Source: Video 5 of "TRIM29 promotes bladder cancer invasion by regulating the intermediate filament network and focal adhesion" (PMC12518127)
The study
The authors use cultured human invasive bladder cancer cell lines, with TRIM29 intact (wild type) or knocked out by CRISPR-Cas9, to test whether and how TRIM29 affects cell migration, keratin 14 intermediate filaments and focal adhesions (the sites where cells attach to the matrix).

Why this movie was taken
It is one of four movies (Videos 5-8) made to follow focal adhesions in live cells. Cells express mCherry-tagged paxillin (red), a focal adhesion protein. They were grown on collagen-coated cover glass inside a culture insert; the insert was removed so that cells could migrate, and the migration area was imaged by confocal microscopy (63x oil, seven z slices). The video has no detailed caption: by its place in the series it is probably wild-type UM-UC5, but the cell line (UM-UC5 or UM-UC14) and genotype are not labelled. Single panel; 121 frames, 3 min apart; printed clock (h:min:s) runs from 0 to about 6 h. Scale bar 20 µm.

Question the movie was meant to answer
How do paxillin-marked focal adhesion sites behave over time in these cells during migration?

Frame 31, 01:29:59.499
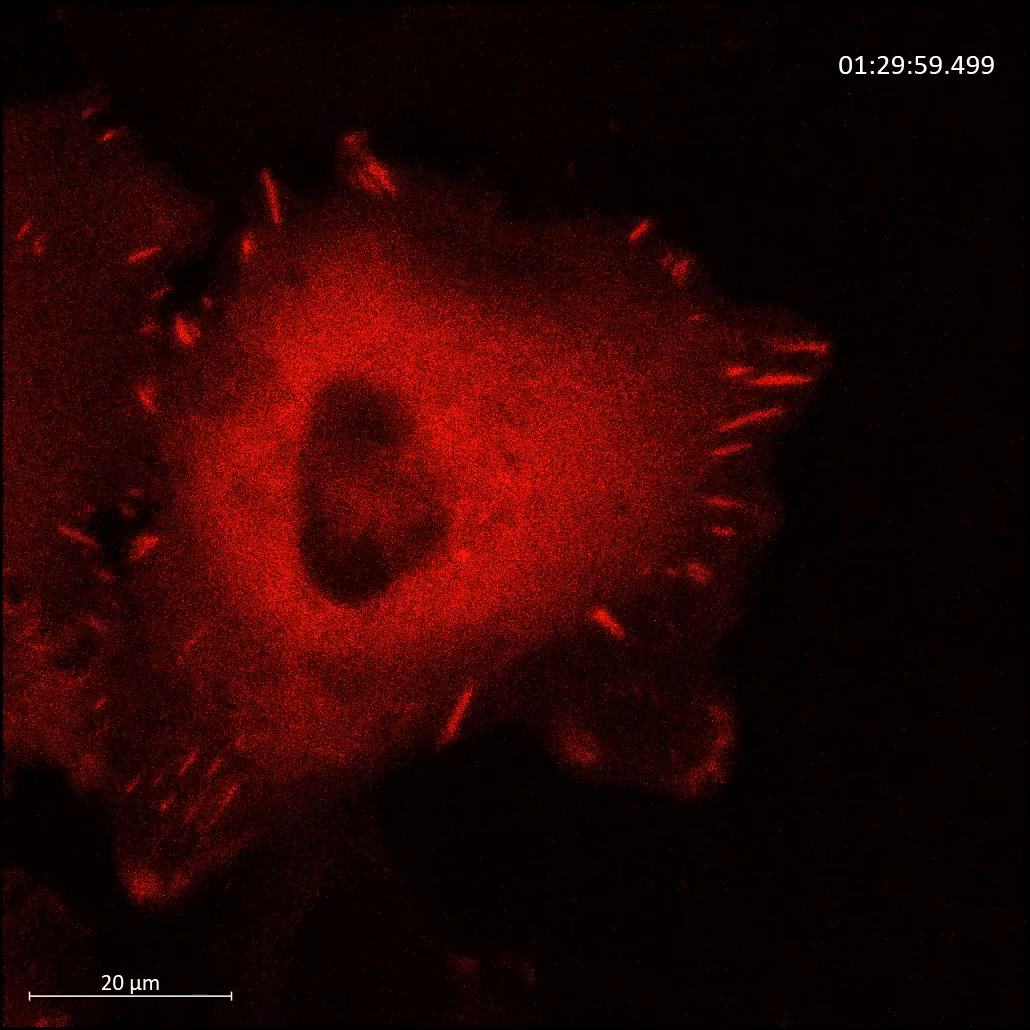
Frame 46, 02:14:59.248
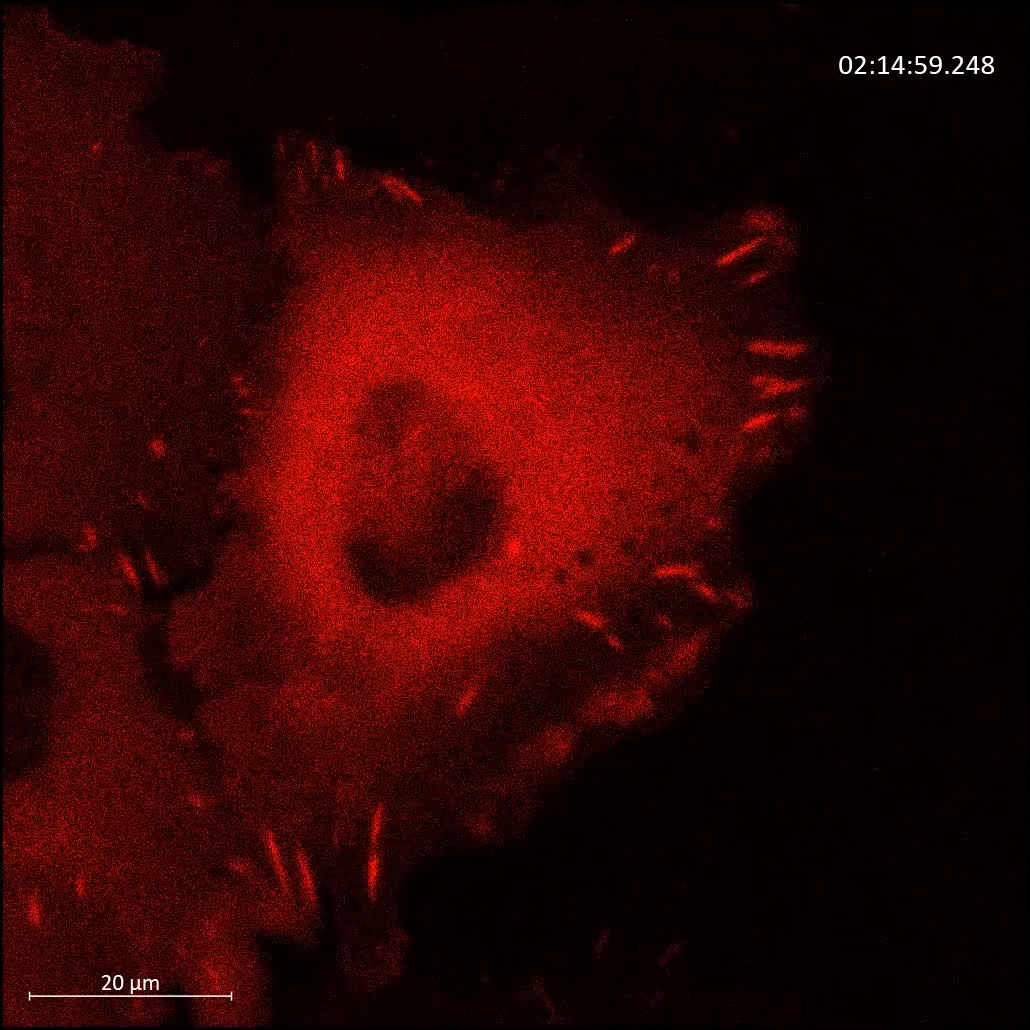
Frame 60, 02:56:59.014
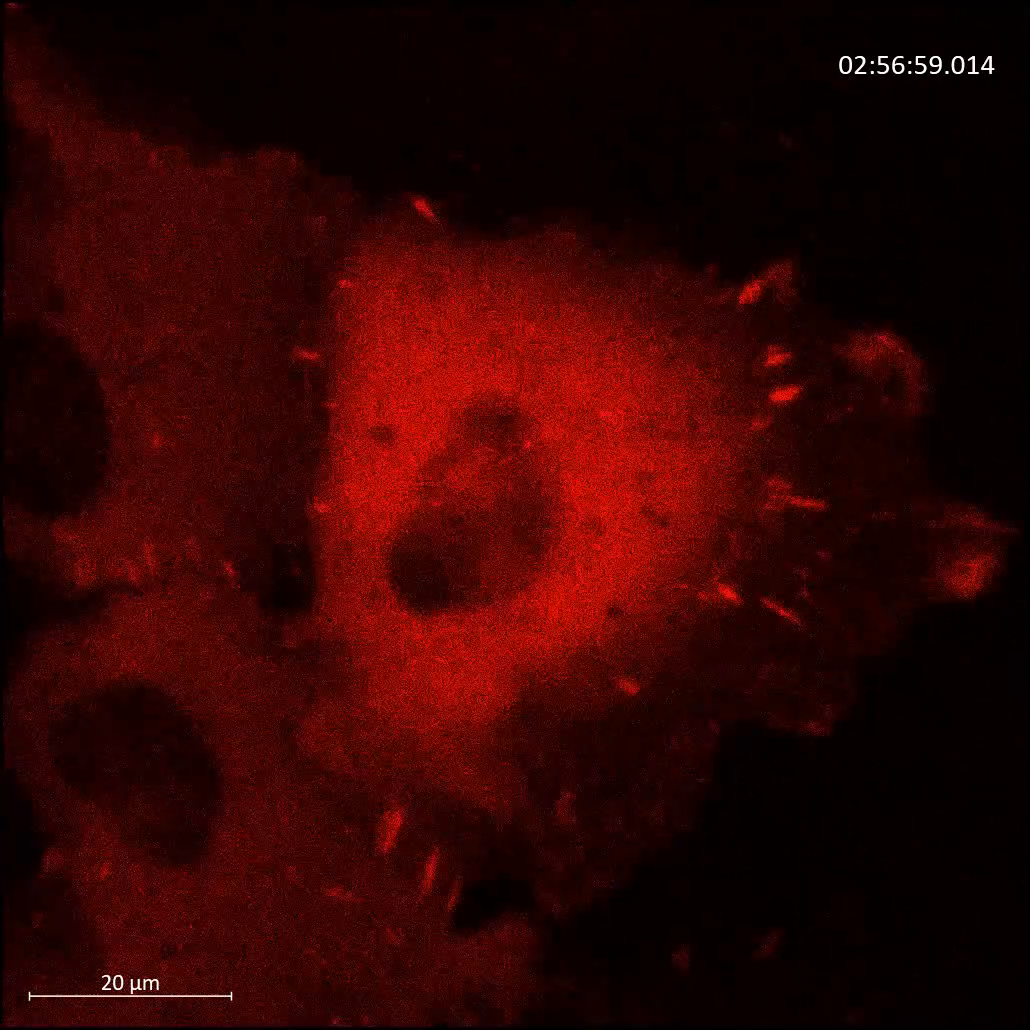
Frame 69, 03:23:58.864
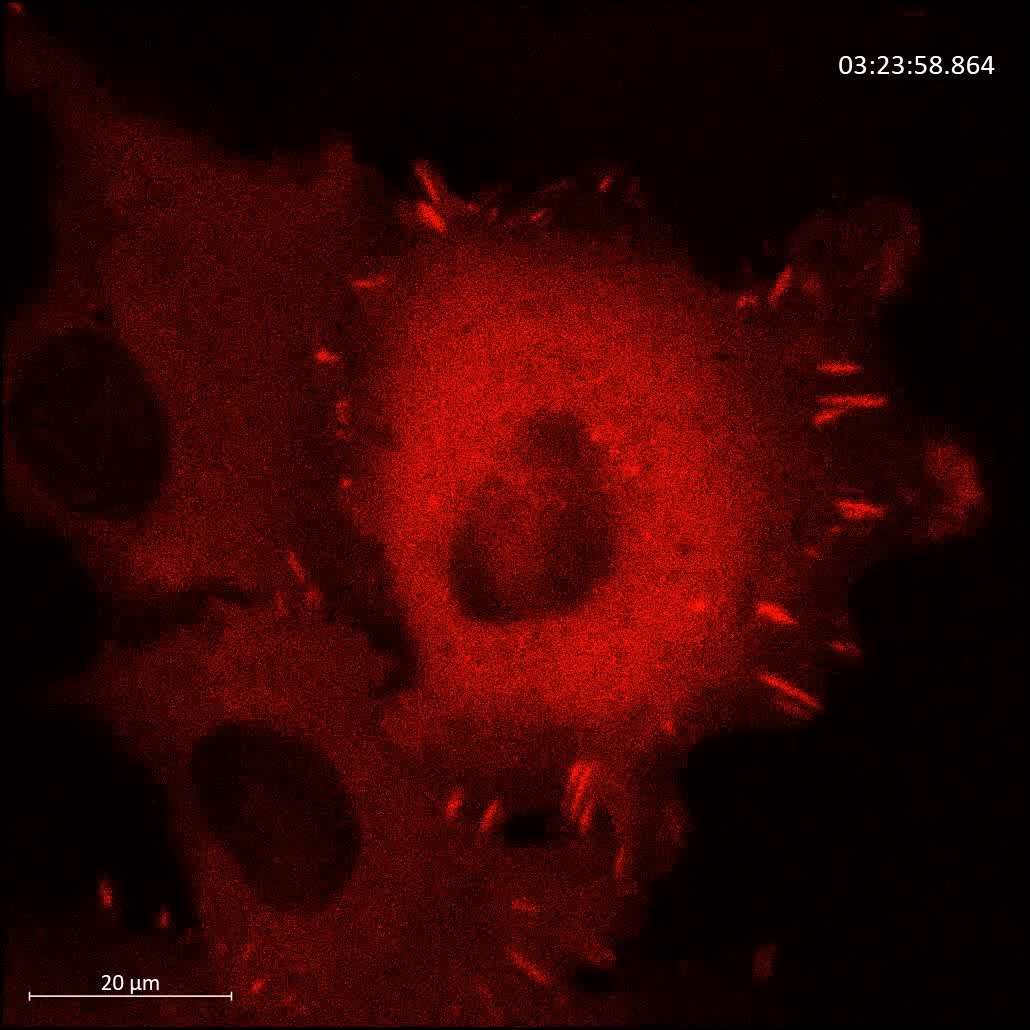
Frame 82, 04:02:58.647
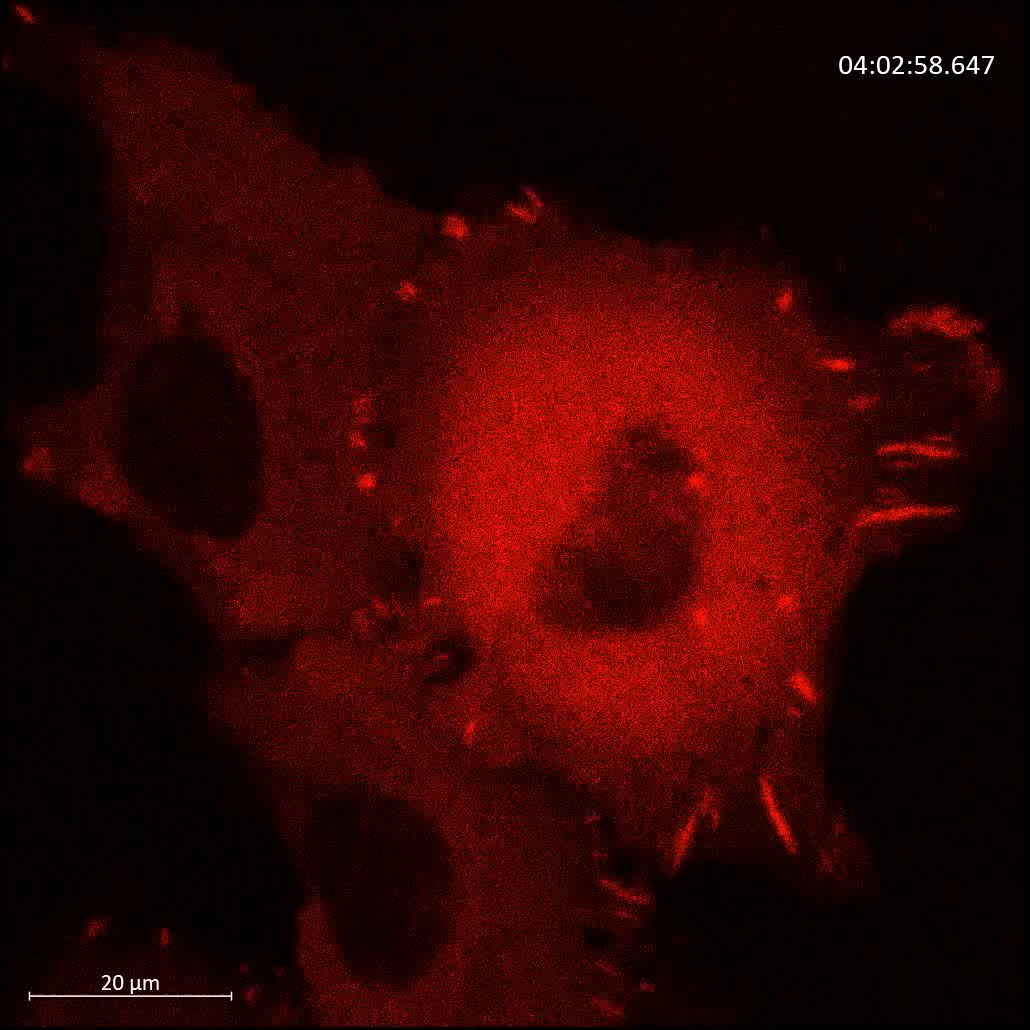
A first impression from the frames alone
Rear adhesions vanish when a follower closes in and return when a gap reopens. Around 1 h 20 min to 1 h 42 min many paxillin contacts line this edge beside the remaining gap. As the follower closes, they thin out, and between about 2 h 24 min and 2 h 42 min the rear edge is straight and almost free of contacts. Small contacts reappear from about 2 h 54 min, as a thin dark seam opens between the cells. With the later loss on the side flank, this makes two contact-linked losses rather than one. The return of contacts makes crosstalk between cell-cell junctions and matrix adhesions more plausible. Rear retraction and turnover could also remove them, and some contacts may belong to the follower.

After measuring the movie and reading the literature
Rear attachments thin out, then return without a gap
Where one cancer cell presses on the back of another, the front cell's attachment sites thin out within about 20 minutes of the gap closing, but they come back while the cells still appear to touch, so in this single event a contact signal and ordinary renewal cannot be told apart.

A leading bladder cancer cell is followed closely by dimmer cells. The first reader saw paxillin contacts on its rear edge vanish as a follower closed in and return as a gap reopened, and took this as crosstalk between cell junctions and matrix contacts. The tests that would decide cause, labelled cadherin and cadherin blocking, cannot be made here, and there is one event in one cell.

The thinning is real. Strong contact area falls from 122 px (frames 31-36) to 6 at 41-43, partly recovers, falls to 6 again at 49-52, and reaches 255 at 61-66. Heavier compression at frames 48-60 does not explain it, though very faint contacts could be missed.

The closing half fits the reader better than I first thought. Beside four of four old contacts the local gap closes at frames 35-36, and they end 6-18 minutes later. The reopening half fails. None of six tracked returning or later contacts has a dark gap within 35 px, and two last 44 and 57 frames beside the follower. A faint partial seam lies near some at frames 59-62, but an equal or darker one lies near short-lived contacts at 44-45.

Is the loss more than turnover? Before any touch, 8 of 14 rear contacts ended. The track-end rate is 1.21 per hour on the free rear, 2.62 at frames 32-55, and 0.85 later while still touching. The rise over the free rear rests on eight ends (p 0.18), and the untouched top edge also rises in that window, to 2.03. Against turnover alone, the touched edge falls further than the top edge, the early touching rate exceeds the later one (p 0.01, unadjusted), and contact area is weakly higher when the seam is darker (rho -0.34). Video 6 is mixed: contacts rise as one stretch of gap closes and halve as another does, with 15 remaining.

So ordinary turnover of sliding contacts is the best account (about 60%), and a transient effect of first touch remains possible (about 30%). Ownership of contacts is inferred from their motion.

The paper does not treat cell contact: Fig. 6 pools turnover, and Figs 4, 5, 7 and Supplementary Fig. 5 are fixed cells. The proposed mechanism is published in neural crest, where matrix contacts begin to disappear 30 s after collision and return on separation. What remains new is only the order of events in a single carcinoma encounter, with its cause untested.

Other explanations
1. First touch transiently triggers contact loss, then contacts rebuild while still touching (about 30%). For: 4 of 4 lost 6-18 min after local closure, deeper fall than the top edge. Against: whole touching-period rate equals free rate, the free top edge also rises, Video 6 mixed; cannot be separated from turnover with 8 ends. The first reader's version, in which return needs a reopened gap, is contradicted by 0 of 6 with a dark gap (about 3%, included in the 30%).
2. Compression, focus or overlap hides contacts (about 7% as main cause). For: smoothed frames 48-60, bright body beside the seam. Against: degradation control, stationary spot; first loss at 41-43 precedes the smoothing. Focus and overlap not testable in this display.
3. Contacts are the follower's (about 3% as the main account). Stationary tracks probably are; returning ones slide at 2.5-4.3 um/h, but the follower also advances, so ownership is not proven.

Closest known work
PMC5988567 (opened, passages), nearest: in neural crest, matrix contacts near a collision begin to disappear from 30 s, depending on N-cadherin and Src/FAK, and increase when cells separate. Same: the proposed loss on contact and return on separation. Differs: head-on collision and seconds to minutes there; follower behind leader, 6-18 min, return without visible separation here. Left as new: only that order in one carcinoma event, cause untested.
PMC6686007 (opened, passages): contact dynamics differ between protruding and retracting edges; sliding rear contacts are cited there as known. Not about neighbours.
PMC11217342 (abstract only): induced sliding followed by rapid disassembly.

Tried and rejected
Compression as main cause of the dip. Duplicate frames: only 1-2. Bleaching and saturation: stable, saturated pixels below 0.1%. Retraction tearing contacts off: correlation has the opposite sign. My earlier estimate of a 20-30 min delay was measured from the first touching elsewhere on the edge; the local measure gives 6-18 min and replaces it. Gap dependence by 20-px segments: P(contact | dark) vs P(contact | closed) 0.25 vs 0.25 (41-48), 0 of 7 vs 0.08 (49-55), 0.50 vs 0.30 (56-66), 0.40 vs 0.29 (67-80), so modestly in favour of the reader late. Limits: edge and regions are threshold or sector based; tracks can break, which adds false ends; the p values treat contacts as independent.

